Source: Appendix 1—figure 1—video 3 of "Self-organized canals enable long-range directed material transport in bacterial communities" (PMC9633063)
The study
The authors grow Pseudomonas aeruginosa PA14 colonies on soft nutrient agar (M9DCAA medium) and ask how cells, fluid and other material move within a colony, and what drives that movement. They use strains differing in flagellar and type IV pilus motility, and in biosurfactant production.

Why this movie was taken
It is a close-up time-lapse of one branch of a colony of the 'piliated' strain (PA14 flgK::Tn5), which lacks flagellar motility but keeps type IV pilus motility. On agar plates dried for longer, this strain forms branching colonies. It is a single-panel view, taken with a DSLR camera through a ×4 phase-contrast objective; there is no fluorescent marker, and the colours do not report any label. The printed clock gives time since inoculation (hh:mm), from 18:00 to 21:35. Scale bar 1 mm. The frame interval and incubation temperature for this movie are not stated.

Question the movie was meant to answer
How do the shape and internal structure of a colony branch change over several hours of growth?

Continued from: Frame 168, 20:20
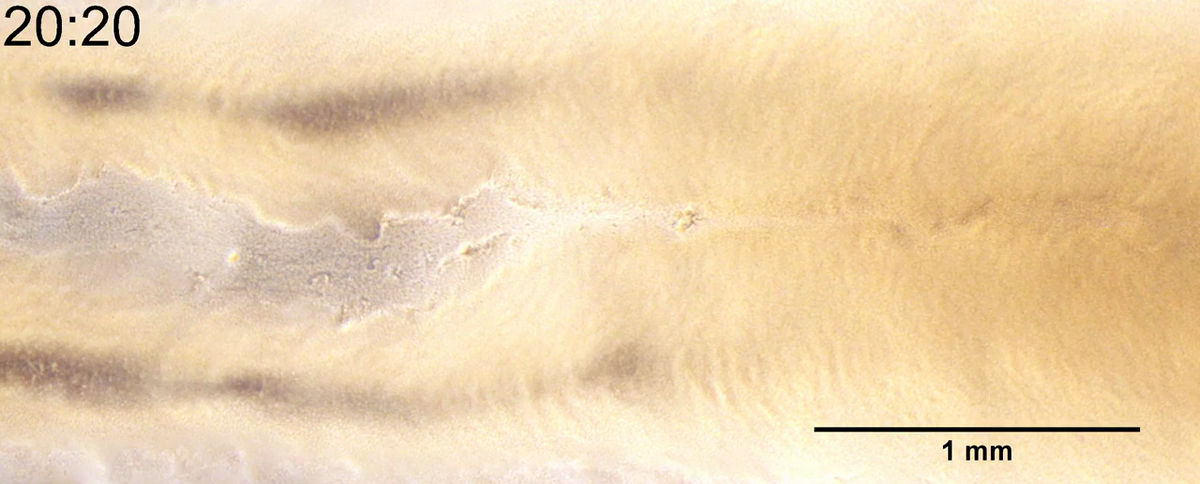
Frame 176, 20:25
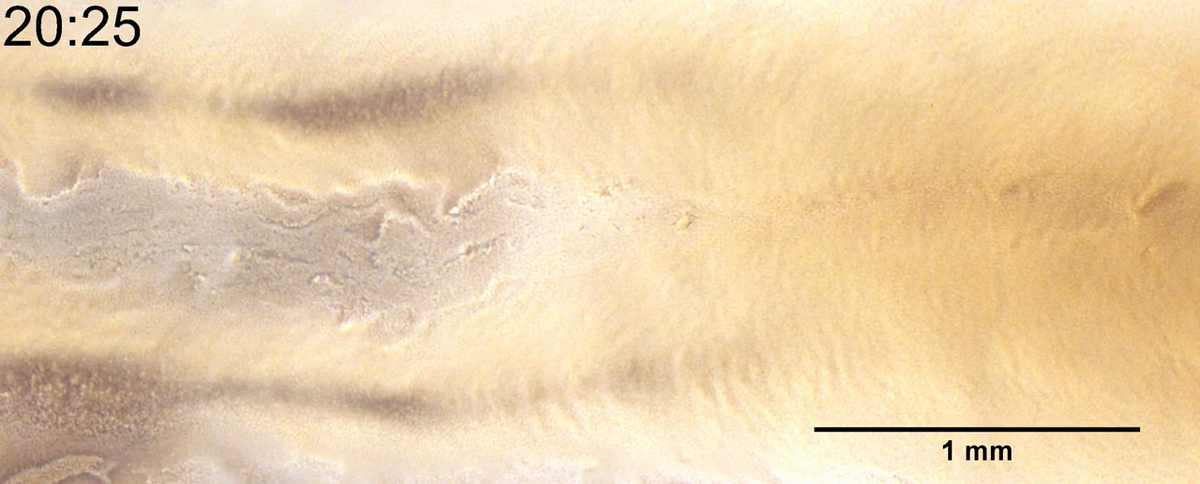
The branch abruptly widens its pale zone, while the narrow path ahead of it loses its outline. One margin recedes about 0.1 mm in five minutes, and between the funnel and the cluster the path, about 0.1 mm wide at 20:20, gives way to a diffuse pale patch about twice as wide. Packed cells are therefore probably thinning on both sides of it, rather than closing over it. Beyond the cluster, the path does fade almost completely; cells may have covered it, or its contents may have spread sideways. The cluster itself stays put. Near the tip side, a short curved mark appears beside the old line, perhaps a fold.

Inside the wide zone, wavy lines now run beside the receding margin, probably edges of thin cell layers left as the flanks peel away. The hazy layer has thinned or withdrawn, revealing clumps and a curved edge, so the inward spread I described was not lasting refilling. The round clump stays put.

The outer flank at the rear changes too: its dark, granular area widens until it reaches the edge of view, and scalloped edges appear beside it. Packed cells may be loosening there, but local thickness changes could look similar.

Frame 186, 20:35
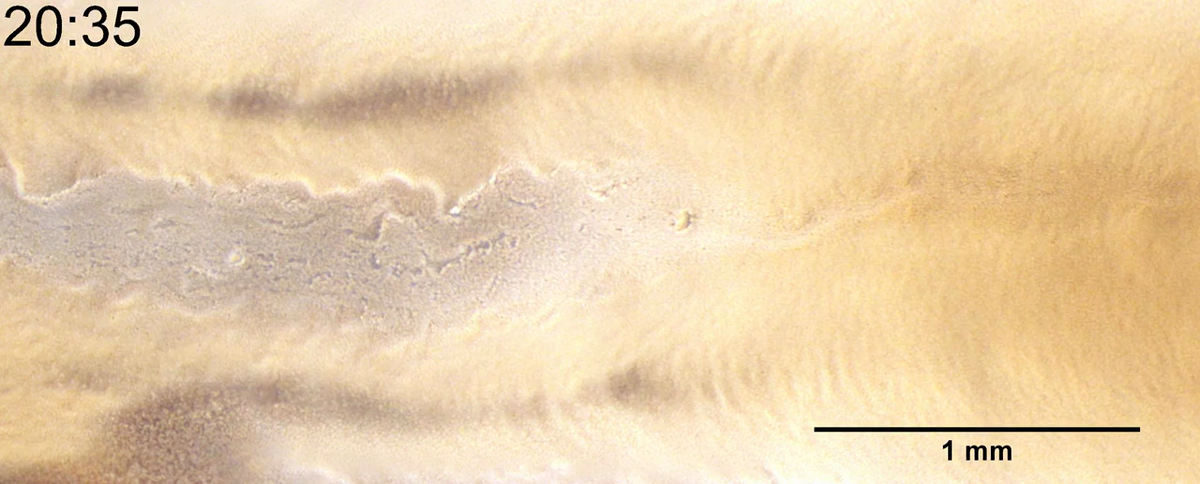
The branch widens its pale zone as far as the cluster and opens a new path toward the tip beside the old one. Over both five-minute steps the zone pushes forward about 0.35 mm in all and reaches the cluster, which stays in place. Beyond it, a thin, bent path appears by 20:35 over roughly 0.7 mm, preceded at 20:30 by a faint double-edged band. The new path swings away from the old line past the cluster, following one edge of that band, and lies about 0.15 mm to its side at the far end, while a faint trace of the old line remains. The branch has therefore not simply uncovered its old path. Forward-pressing fluid or cells may have found a weaker line through the packed layer, or the layer may have thinned most along that edge; neither is seen directly. The curved mark nearer the tip is gone by 20:30, so it was probably a passing fold.

In the outer rear flank, the front of the dark granular area moves about 0.2 mm tipward by 20:30, then nearly stops, while denser-looking material replaces it behind. This weakens my loosening idea: cell-rich material may be spreading in, though a travelling thickness change remains possible. The round clump still does not move, so it is probably anchored.

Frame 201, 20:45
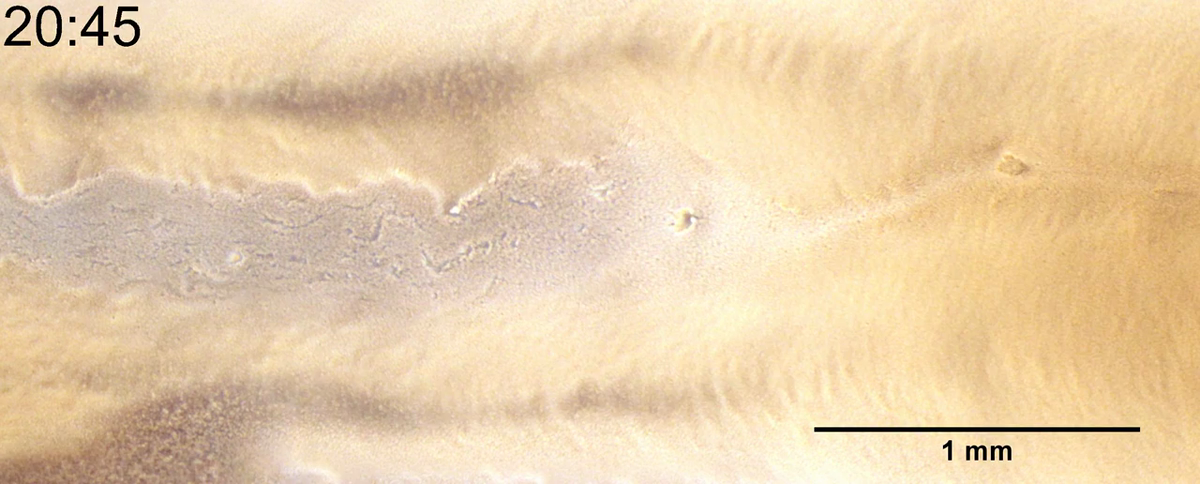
The branch continues to open its centre toward the tip, now past the cluster that marked the end of the pale zone. The zone spreads about 0.2 mm beyond the cluster, which stays fixed, so the retreating cells probably left it attached rather than clearing it away. Ahead, the flanks form a smooth funnel into the thin path, which loses its bend and becomes clear about 0.3 mm farther forward. Toward the tip this path now runs about 0.2 mm to the side of the old line, so flow or thinning is probably setting a new course rather than refilling the old one.

A new clump, about 0.1 mm across, appears at the path's leading end by 20:45, where only a faint mark showed at 20:40. Aggregates may have lodged there, or packed cells may have buckled or been uncovered; no arriving material is seen.

The funnel opens unevenly: one margin recedes about 0.1 mm while the opposite flank farther back creeps inward and loses its ragged edge. The wavy layer edges fade, perhaps as leftover cells disperse. The round clump and the rear granular front barely move.

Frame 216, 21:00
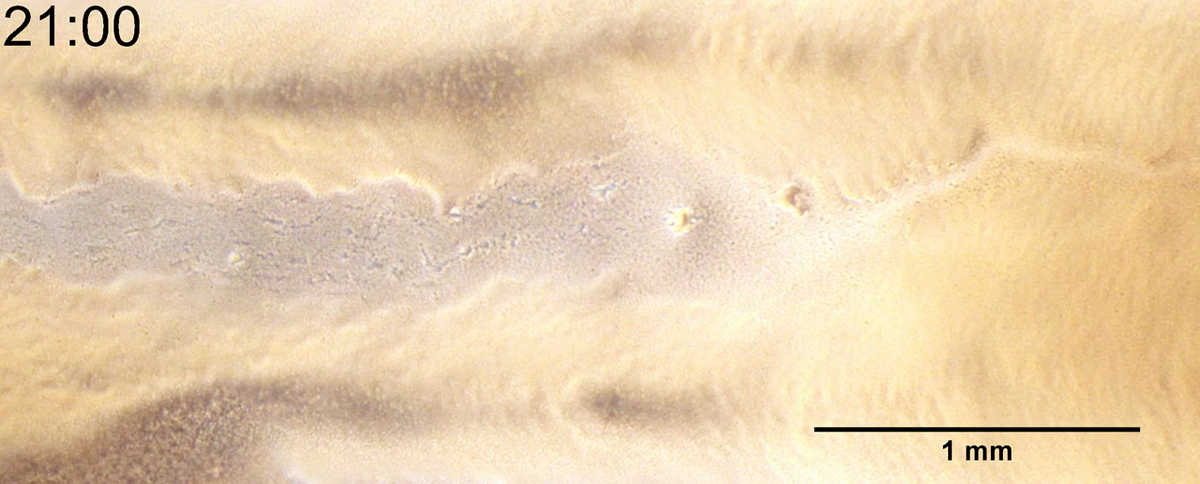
The branch keeps clearing its centre toward the tip. The clump that appeared at the path's leading end is already fainter by 20:50 and gone by 21:00, while the path runs past it as a clear line toward the tip, with a sharp bend where it sat. This weakens my idea of a lodged plug; a passing fold of packed cells is likelier, though dispersal or carriage onward is possible.

At the funnel, a different clump emerges at the receding margin by 20:55 and by 21:00 stands out from the flank, about 0.35 mm ahead of the fixed cluster. It grows clearer in place, so retreating cells probably uncovered it; nothing shows it arriving from the tip. The opposite margin instead sharpens into small lobes, suggesting packed cells piling up or creeping inward there.

Dark patches in the outer flanks strengthen and fade without consistent travel, which favours local thickness changes over spreading cells. The round clump stays put.

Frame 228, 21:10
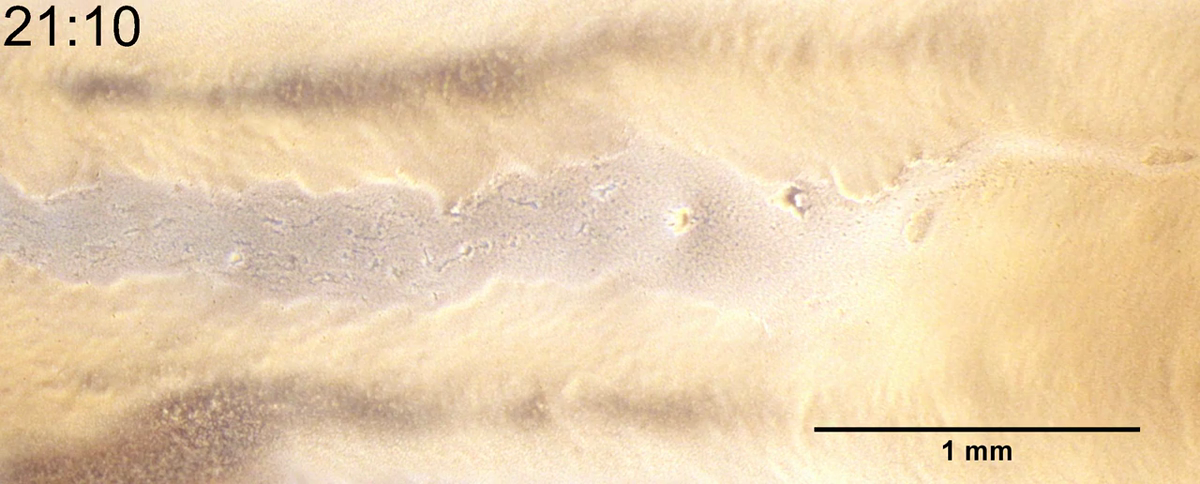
The branch keeps clearing its centre toward the tip, now by widening the thin path as well as lengthening the pale zone. By 21:05 the sharp bend has lost its dark crease and smoothed into a gentle arch, and by 21:10 the path there is a pale band roughly 0.1 mm wide. This supports the passing-fold idea from the last note: the packed cells probably relaxed once the path opened around them, through thinning or renewed flow.

Where the funnel meets the path, one flank breaks into sharper lobes while the cells ahead of it recede. Beside the opposite flank an oval body about 0.1 mm long becomes distinct by 21:10, where only a faint streak lay at 21:05, and a similar one appears inside the path nearer the tip. The first emerged in place, so both are probably aggregates being uncovered, or small pockets opening in the packed layer; neither is seen travelling. The wide zone behind hardly changes and its clumps stay attached, so remodelling is concentrated at the leading end.

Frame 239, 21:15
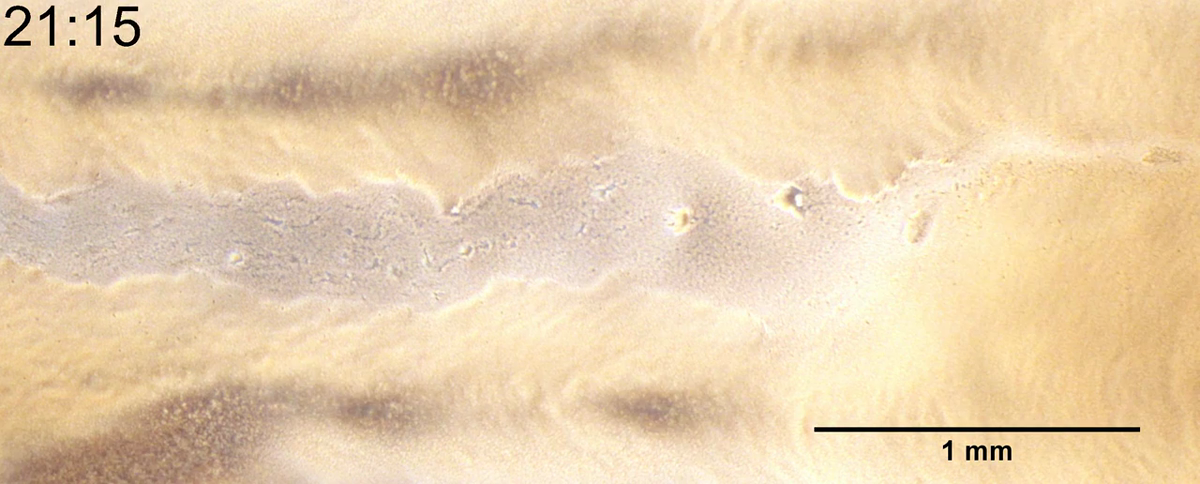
The branch keeps peeling packed cells back from the leading end of its pale zone, now more slowly. The flank beside the oval body recedes until the body stands out against paler ground. It has not moved, and the similar body in the path nearer the tip also keeps its place. Both are therefore probably attached aggregates being uncovered rather than cargo, though small pockets in the layer remain possible. The path between them grows paler and its far margin less distinct, consistent with a thinning cell layer; no material is seen moving through it.

Both outer flanks change more abruptly. Their long dark bands break into separate patches: one condenses to about 0.4 mm and darkens, while a small neighbour disappears. This happens in place within five minutes, too fast for growth, so fluid or cells are probably shifting locally and altering film thickness, perhaps by buckling. The wide zone and its clumps hardly change, so flank reshaping need not depend on erosion there.

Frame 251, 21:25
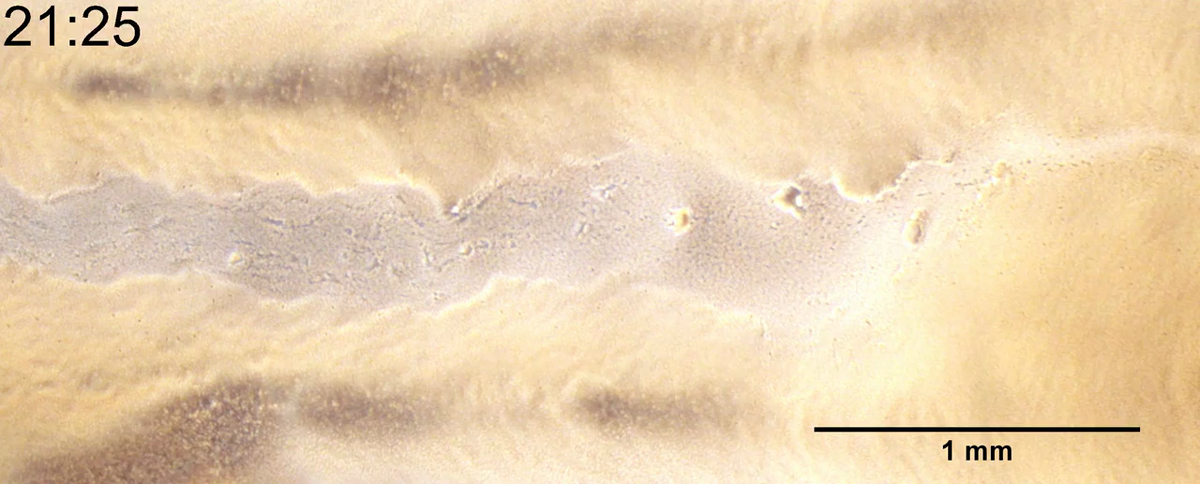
The branch keeps thinning packed cells where its pale zone runs into the path toward the tip, while the wide zone behind is almost static. The path's entrance broadens slightly, mostly after 21:20, and a small clump becomes distinct there, about 0.25 mm ahead of the oval body. The oval body sharpens in place, still consistent with an attached aggregate being uncovered.

The similar body nearer the tip is fainter at 21:20 and gone by 21:25, so my reading of it as attached looks wrong: it was more likely a transient fold or pocket, or an aggregate that dispersed or left. It did not become the new clump, since both are present at 21:20.

In the outer flanks, dark patches smear into a longer band on one side by 21:20, then separate again by 21:25, while the opposite band darkens farther back as its front patch fades. Such reversals favour fluctuating film thickness, perhaps from fluid redistribution, over growth or steady cell spreading.

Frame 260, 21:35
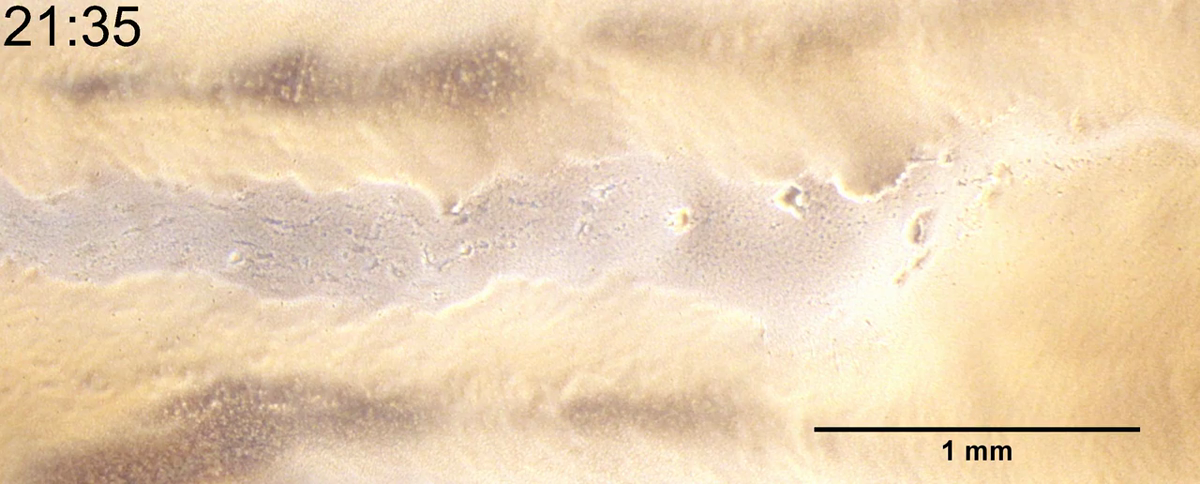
The branch is still stripping packed cells from the leading end of its pale zone as the movie ends. By 21:30 a strand about 0.15 mm long appears beside the oval body, along the diffuse flank opposite the lobed one, and by 21:35 it has broken into small clumps. The oval body keeps its place, so the strand is probably the edge of a peeling layer or more attached material being uncovered; nothing is seen carrying it there. Slightly tipward, the path's entrance grows paler and another small clump becomes distinct, while the wide zone and its clumps stay fixed.

In one outer flank, a dark patch strengthens by 21:30, and a fainter one about 0.6 mm behind it becomes equally distinct by 21:35; opposite, a patch gathers toward the tip and then spreads back. The whole image is darker at 21:30, which exaggerates the first step, but these shifts in place still fit changing film thickness.

Over 3.5 hours, this branch has turned a fingered front into a narrow tract and then a broad pale zone. That is consistent with a remodelled, possibly flow-carrying channel, but these frames never demonstrate transport through it.

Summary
This *P. aeruginosa* branch cannot swim, yet its front spreads faster than growth probably allows. Fluid-driven flow, helped by surfactant wetting, is likelier than pili pulling cells individually; neither was measured here. In other work, surface-tension gradients and water drawn from the agar are the two main fluid models for such branches (PMC10327653). The tip advances at about 1 µm/s from 18:00 to 18:15, slows to about 0.5 µm/s by 18:55, and leaves view after 19:00.

Just behind the rim, a grainy interior path splits into fingers. Side fingers close while central ones run on, leaving a single smooth-walled trunk by 19:20. The flanks, probably packed cells, then squeeze most of that trunk into a narrow tract by 20:00.

Farther back, the flanks recede from a pale zone that widens from about 18:40 onward. The path ahead of it lengthens tipward, quickly so at 20:10–20:20, fades at 20:25, and is replaced by 20:35–20:45 by a path up to about 0.2 mm to one side. By 21:35 the zone's wide part reaches about 1.8 mm farther tipward than at 19:10. Erosion or fluid thinning could clear it; no material was tracked moving through it.

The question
The movie answers this clearly for visible shape and structure, but only partly for what the structures are. The outline changes from a smooth lobe about 1.1 mm wide (18:00) to a branch wider than the field, with kinks as its front advances. Inside, a fingered front (18:00, 19:10) becomes a narrow tract (20:00), then a broad pale zone opening tipward (20:45, 21:35). Change is not steady: the path fades at 20:25 and returns on a new line. Later tip shape and speed cannot be judged. Five-minute steps give neither height nor velocity. A real-time companion movie of the same strain shows texture drifting toward the tip inside a similar fingered channel, with no drift detected in its flanks, which makes a flow channel the likeliest reading here without proving it.

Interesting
1. Fingering keeps reforming about 0.1–0.15 mm behind the rim until about 18:55. A runnier fluid may be pushing into viscous packed cells, as in viscous fingering, which has been proposed for whole branches (PMC10540860). Moderately sure of the pattern, unsure of the cause. Test: vary surfactant production or matrix stiffness, and track beads around the fingers.

2. Some clumps stay put while the zone opens around them, including the round one (19:10–21:35) and the cluster prominent from 20:20. They could be matrix-bound aggregates that resist flow. Confident that they stay put, unsure what they are. Test: stain matrix and live cells, compare matrix or pilus mutants, and apply controlled flow.

3. The path is rerouted rather than simply reopened (20:25–20:45), and dark flank patches shift in place over five-minute steps (21:15–21:35). Fluid pressure may fluctuate, deform the film and break through along its weakest line. Confident that both change, speculative about pressure. Test: map height by interferometry alongside bead tracking, and change agar water content.

